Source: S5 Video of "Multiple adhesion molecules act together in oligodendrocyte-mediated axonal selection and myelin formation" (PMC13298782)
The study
The authors use zebrafish larvae lacking one, two or three adhesion molecules found where myelin meets the axon (Cadm4 and Mag along the internode, Cntn1b at the paranode), and test what these molecules do when oligodendrocytes choose axons and make myelin in the spinal cord.

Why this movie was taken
It is one of a set following individual oligodendrocyte lineage cells in wild type and mutants from the precursor stage into the myelinating stage. This one is the triple knockout lacking Cadm4, Cntn1b and Mag (label CCM-/-), in a living, anaesthetised larva at 2.5–3.5 days post fertilization. Cells are sparsely labelled with myrf:EGFP-CAAX, a membrane-targeted EGFP that shows the cell and its processes; signal appears dark on a light background. Single panel, projection of a confocal z-stack; by the paper's convention lateral views have dorsal up and anterior left. Yellow arrowheads were added by the authors. One frame every 15 min for 13 h, clock printed (00:00 to 13:00 h). Scale bar 10 µm.

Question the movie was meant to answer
How do the processes and any myelin sheaths of a single oligodendrocyte behave over time when these three adhesion molecules are missing?

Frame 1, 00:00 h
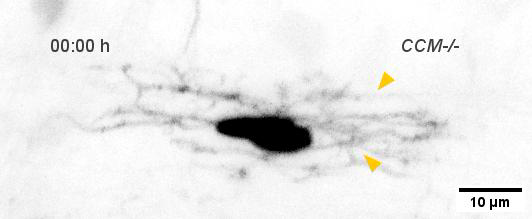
This oligodendrocyte lineage cell is exploring the axons of the spinal cord and has not yet built a recognisable myelin sheath. Its membrane-targeted EGFP outlines a soma about 15 µm long and a spray of thin, branched, beaded processes, which together span about 55 µm, mostly along the anterior–posterior axis. That is the direction in which most spinal axons run, so the processes are probably already following axons, although the axons are unlabelled. No process shows the smooth, evenly thickened, unbranched profile of a sheath. Activity of the myrf reporter indicates that the cell is entering differentiation, so it is best read as premyelinating.

In wild-type zebrafish, such cells extend and withdraw processes over minutes to hours, then wrap selected axons and lengthen those contacts into sheaths within a few hours, while other processes are lost. Cadm4 and Mag on the internodal membrane and Cntn1b at the paranode are candidates for holding or recognising the axon. With all three missing, the test is whether contacts still become sheaths, and whether those sheaths stay, grow properly and remain on their axons. The authors' arrowheads mark very faint, fine processes posterior to the soma, whose fate one frame cannot tell.

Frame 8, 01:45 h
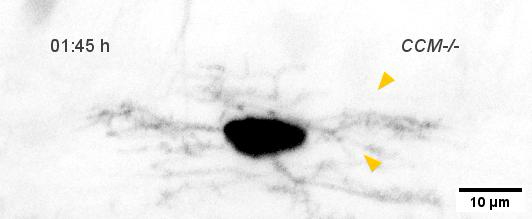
The cell is still sampling axons and replaces much of its fine arbor between successive 15-min frames, so losing Cadm4, Cntn1b and Mag does not abolish process extension or retraction here. Dorsally, a thin process reaches out at 00:30 and an arched one spans the region behind the soma at 01:00, but most of that posterior arch is gone by 01:45, as expected for contacts that were not stabilised.

One ventral branch behaves differently. It is clear by 01:00, stays attached to the soma, and by 01:15–01:30 carries a long process running posteriorly. By 01:45 this process is about 23 µm long from its branch point and thicker toward its far end. It is probably following an axon and could be an early wrapping attempt, but its uneven outline does not yet show a sheath. The soma becomes more compact, from about 15 to 13 µm long, while the arbor still spans about 55 µm. Without a wild-type cell alongside, this turnover cannot be called abnormal.

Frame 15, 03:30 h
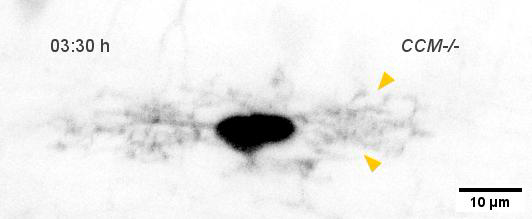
The cell abandons its most persistent axon contact here and still makes no recognisable sheath. The ventral process suggested earlier as an early wrapping attempt first grows, from about 23 µm to at least 26 µm by 02:15, and at 02:30 still reaches about 23 µm with a small branched tip. It then shortens from its far end, to under 20 µm by 02:45–03:00, and leaves only a short remnant near the soma by 03:30. It never became smooth or evenly thick, so it was probably a long exploratory contact that failed to stabilise.

The other ventral processes are also largely lost, while the arbor along the axis of the soma is rebuilt: straight posterior processes fan out at 02:30 and give way to a fine meshwork between the arrowheads, and anterior branches reach farther forward. Total span stays around 55–60 µm, so the cell is redistributing membrane rather than collapsing. Weakened adhesion could explain the retraction, but wild-type cells also withdraw such contacts.

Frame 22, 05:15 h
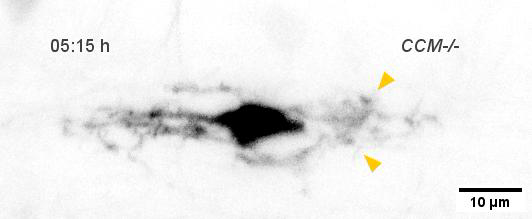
The cell is concentrating its membrane into fewer, stronger processes along the anterior–posterior axis, perhaps a step toward ensheathment, though it still has no clear sheath. From 04:00 the anterior meshwork resolves into two roughly parallel branches from the soma, which persist and become more intense by 05:00–05:15. They remain beaded and branched, so they are probably trunks or bundled processes following axons.

The soma also changes from a smooth oval to an angular body drawn out at both ends, as if its membrane and cortex were being remodelled into these branches. A dorsal process persists from 04:30, running along the axis for about 12 µm by 05:15, and a ventral process becomes a curved band beneath the soma. Both are candidate axon contacts.

Posteriorly, the meshwork between the arrowheads condenses into a hazy patch, either a membrane sheet or unresolved fine processes, while the tip beyond it keeps extending and retracting. Overall span stays near 60 µm. The triple mutant cell can therefore retain some processes for at least 45 min, but durable wrapping remains unproven.

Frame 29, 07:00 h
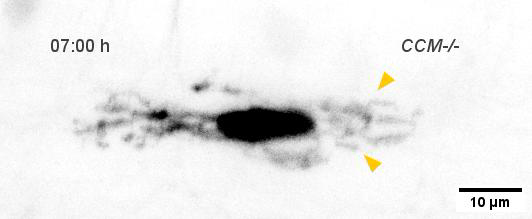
The cell is still mostly sampling, but its posterior processes begin to sort into short segments along the cord axis, a possible first step toward ensheathment. The soma is a smooth spindle again by 05:45 and about 16 µm long at 07:00, so its angular shape was transient and poor evidence for lasting remodelling into branches.

Anteriorly, the trunks persist near the soma, but from 06:30 their far ends splay into beaded, looping twigs, suggesting that the stable bases support continued sampling. The dorsal candidate contact lasts through 06:00, then fades and is reduced to two short, dense segments by 07:00, so it has not lengthened steadily. The ventral band stays looped beneath the soma, then becomes a hazy patch about 9 µm long, possibly a membrane sheet.

Posteriorly, the patch between the arrowheads repeatedly condenses and loosens. By 07:00 short, roughly parallel segments lie beyond it, and another, about 4 µm long, appears at the lower arrowhead. They probably follow neighbouring axons and could be first wrapping attempts, though the membrane label cannot show wrapping. Wild-type cells of the same series also carry short, straight segments by this time, so this step is not obviously late here.

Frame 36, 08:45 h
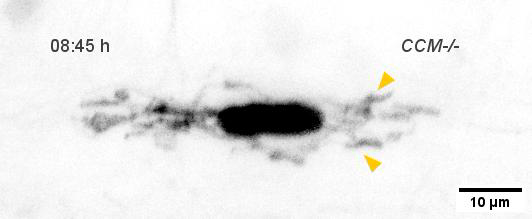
The cell now makes what are probably its first nascent sheaths, but holds them unsteadily. At the lower arrowhead, a dense, straight, blunt-ended segment parallel to the cord axis is evident by 07:15 at about 6 µm. It fades to a faint trace at 07:45, is back at about 4 µm by 08:00, reaches roughly 7–8 µm at 08:30 and is about 6 µm at 08:45. A contact at the upper arrowhead strengthens from 07:30, and a process between them extends about 3 µm farther posteriorly. They probably follow separate axons. Wild-type cells of the same series form segments of this shape in the same hours, and in other zebrafish work newly wrapped sheaths are 2–5 µm long (PMC7523326), so the size and form fit early ensheathment, although the membrane label cannot prove wrapping. Loss and renewal at one site resembles the repeated ensheathment of an axon seen in zebrafish without these mutations (PMC10198724).

Elsewhere, sampling continues. The dorsal contact renews as a short segment, joined by a thin arched process to the anterior trunk by 08:15. The ventral patch separates into fine, beaded processes, so the earlier membrane-sheet reading now looks unlikely. Some adhesion therefore persists without all three molecules, perhaps through others.

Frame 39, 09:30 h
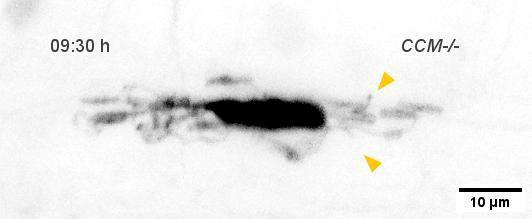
The cell withdraws the two posterior contacts that were probably its first nascent sheaths, so holding an axon for about an hour and a half did not make them stable. The segment at the lower arrowhead, about 6 µm long at 08:45, shrinks to a small dot within 15 min and is gone by 09:15. The upper contact breaks into two beads at 09:00 and leaves a faint remnant. Neighbouring processes farther posterior persist, including a short segment just beyond the lost one, arguing for local loss rather than general retraction or dimming. Failed adhesion could explain this, but so could normal pruning: in zebrafish without these mutations, oligodendrocytes lose about 80–90% of their early ensheathments (PMC10198724).

Dorsally, the cell invests in another contact: the short segment extends along the axis to about 9 µm by 09:15 and is still about 7 µm at 09:30, although its arched link to the anterior trunk is no longer visible. It too is a likely nascent sheath, though still uneven. The soma tapers into the anterior trunk, whose ventral twigs re-form as beaded loops, so sampling continues.

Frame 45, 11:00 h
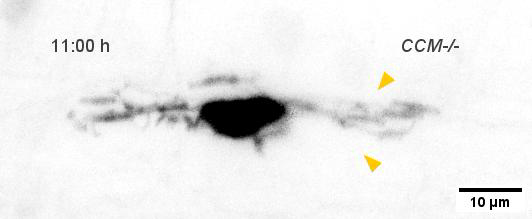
The cell lengthens its dorsal contact, now its longest likely nascent sheath, but does not keep extending it. This contact grows along the axis from about 7 to 11–12 µm by 10:30, extending anteriorly, then stalls at roughly 11 µm, with its posterior part faint by 11:00. Its straight course and persistence show that a contact can be held for about two hours without Cadm4, Cntn1b and Mag. Two parallel anterior segments and a short posterior one, each lying along the cord axis, are also held throughout, so the cell keeps several likely early sheaths, all short.

The ventral process fails faster: it throws out a thin extension at 09:45, spreads into a faint fan at 10:00, and withdraws to a knob by 10:15 and a stump by 11:00.

The soma then shortens rapidly, from about 19 µm at 10:30 to 17 at 10:45 and 14 at 11:00, and bulges ventrally. Its posterior end pulls back about 5 µm, yet the posterior processes stay in place, joined by a newly exposed thin strand. They are probably anchored to axons while the cortex contracts or the cell body shifts; this is not wholesale detachment.

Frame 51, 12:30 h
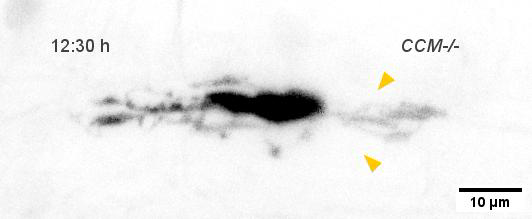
The cell body now moves back between processes that stay in place, while the cell's likely early sheaths are kept but do not grow. After its abrupt shortening the soma re-extends, from about 14 to 17 µm within 15 min and to 18 µm by 12:30, as its posterior end advances roughly 6 µm in uneven steps. The far posterior processes barely move, which fits anchorage to axons. So the earlier shortening was reversible, more like cortical contraction or soma shuffling than commitment to a new shape. By 12:30 the soma narrows, exposing a thin ventral process beside its anterior half.

The dorsal contact stalls, then shortens to about 8 µm and fades by 12:30. The ventral stump re-extends slightly, but from 12:00 only its knob is visible; its link to the soma is either unresolvably thin or broken.

Anteriorly, two short, parallel segments persist throughout, and the ventral one, about 5 µm long, is dense by 12:30; posteriorly a segment of 4–5 µm also persists. They probably lie on neighbouring axons as short sheaths or arrested wrapping attempts, but have not lengthened. In this mutant cell, then, holding a contact and elongating it come apart.

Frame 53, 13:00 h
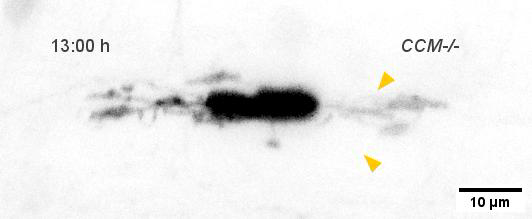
The cell ends 13 h alive and probably in an early myelinating state: it holds several short, likely nascent sheaths but has lengthened none into a long one. The dorsal contact darkens again at about 8 µm, so its fading at 12:30 was not a loss, but it has not grown. Anteriorly, the ventral of the two parallel segments stays dense at 5–6 µm, and posteriorly a segment of 4–5 µm is still held beside the longer process. The soma keeps its length of about 18 µm while its anterior half broadens over the ventral process exposed at 12:30. A faint strand now joins the ventral knob to the soma, so that link was probably too thin to resolve rather than broken.

Span remains near 57 µm, yet no clearly delimited segment exceeds about 10 µm. In wild-type cells of the same series at 13:00, several segments reach about 15–20 µm. Short sheaths are also known in zebrafish lacking Cntn1b and Mag (about 9 µm against 17 µm, PMC6805957), so poor elongation after weak axon adhesion is a reasonable reading. Slow differentiation or a poorly productive cell are others that one cell cannot exclude.

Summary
An oligodendrocyte samples axons with fine processes, then normally stabilises some contacts, wraps them and lengthens them into sheaths. This triple mutant cell sampled throughout and, from about 07:00, probably formed short nascent sheaths, but lengthened none into a long one. At 00:00 it bore a broad, branched arbor. A ventral process grew to at least 26 µm by 02:15 and retracted by 03:30. From 04:00 the cell concentrated membrane into anterior trunks whose far ends kept remodelling. Straight segments at both arrowheads formed from about 07:15–07:30, one of them fading and renewing on the way, then retracted between 08:45 and 09:15. A dorsal segment grew to 11–12 µm by 10:30, then stalled and shortened to about 8 µm. Two anterior segments and one posterior segment, about 4–6 µm long, persisted from about 09:15 to the end. The soma shortened by about 5 µm between 10:30 and 11:00 and re-extended by 12:30 while the posterior processes stayed in place. By 13:00 the arbor was sparser and narrower dorsoventrally (about 12 versus 17 µm). Its length remained roughly 55–60 µm.

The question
The movie answers partly. Without Cadm4, Cntn1b and Mag, this cell still samples axons, begins what look like sheaths, and holds some for hours; others are lost quickly and none elongates steadily. The clearest evidence of loss is the pair of arrowhead segments, dense at 08:45 and lost by 09:15. They have the straight, blunt form of the segments that wild-type cells of the same series make in the same hours, so retracting nascent sheaths is the likeliest reading, although the membrane label alone cannot distinguish wrapping from lying alongside an axon. The contrast with those wild-type cells is in growth: several of their segments reach about 15–20 µm by 13:00, whereas the clearly delimited segments here stay at about 10 µm or less. Retraction itself is not diagnostic, because a wild-type cell in the series also loses a short segment, after more than 4 h, and zebrafish oligodendrocytes without these mutations lose about 80–90% of early ensheathments (PMC10198724). Shorter and fewer sheaths are known in cntn1b/mag double mutants (PMC6805957), which fits poor stabilisation and elongation here. One cell per movie cannot measure rates, or exclude slow differentiation or different target axons.

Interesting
1. Starting and growing a sheath come apart. A fine meshwork becomes short, parallel segments at about the same time as in wild type, but these then stay short. The three molecules may matter more for keeping and extending a wrap than for beginning one. The lengths are clear; the cause is a guess. Test with labelled axons, an mbp reporter, longer imaging of many cells and correlative electron microscopy.

2. Segments held for over an hour vanish within 15–30 min, while neighbours remain. This suggests local, triggered withdrawal. I am confident of the timing but not the cause. In other zebrafish work, high-amplitude calcium transients are linked to retraction of nascent sheaths (reviewed in PMC12148935), so calcium imaging in processes and axons, compared with wild type, would test this.

3. The soma shortens by about 5 µm and re-extends between largely stationary posterior processes (10:30–12:30). Some anchorage probably survives through other adhesion molecules, while the cell body contracts or shifts. The cell also stays intact, unlike another triple mutant cell in the series that disintegrated within 13 h. I am moderately sure of the anchorage; rotation could contribute. Test with volumetric imaging, actomyosin reporters, laser cutting of processes, and disruption of other adhesion molecules.

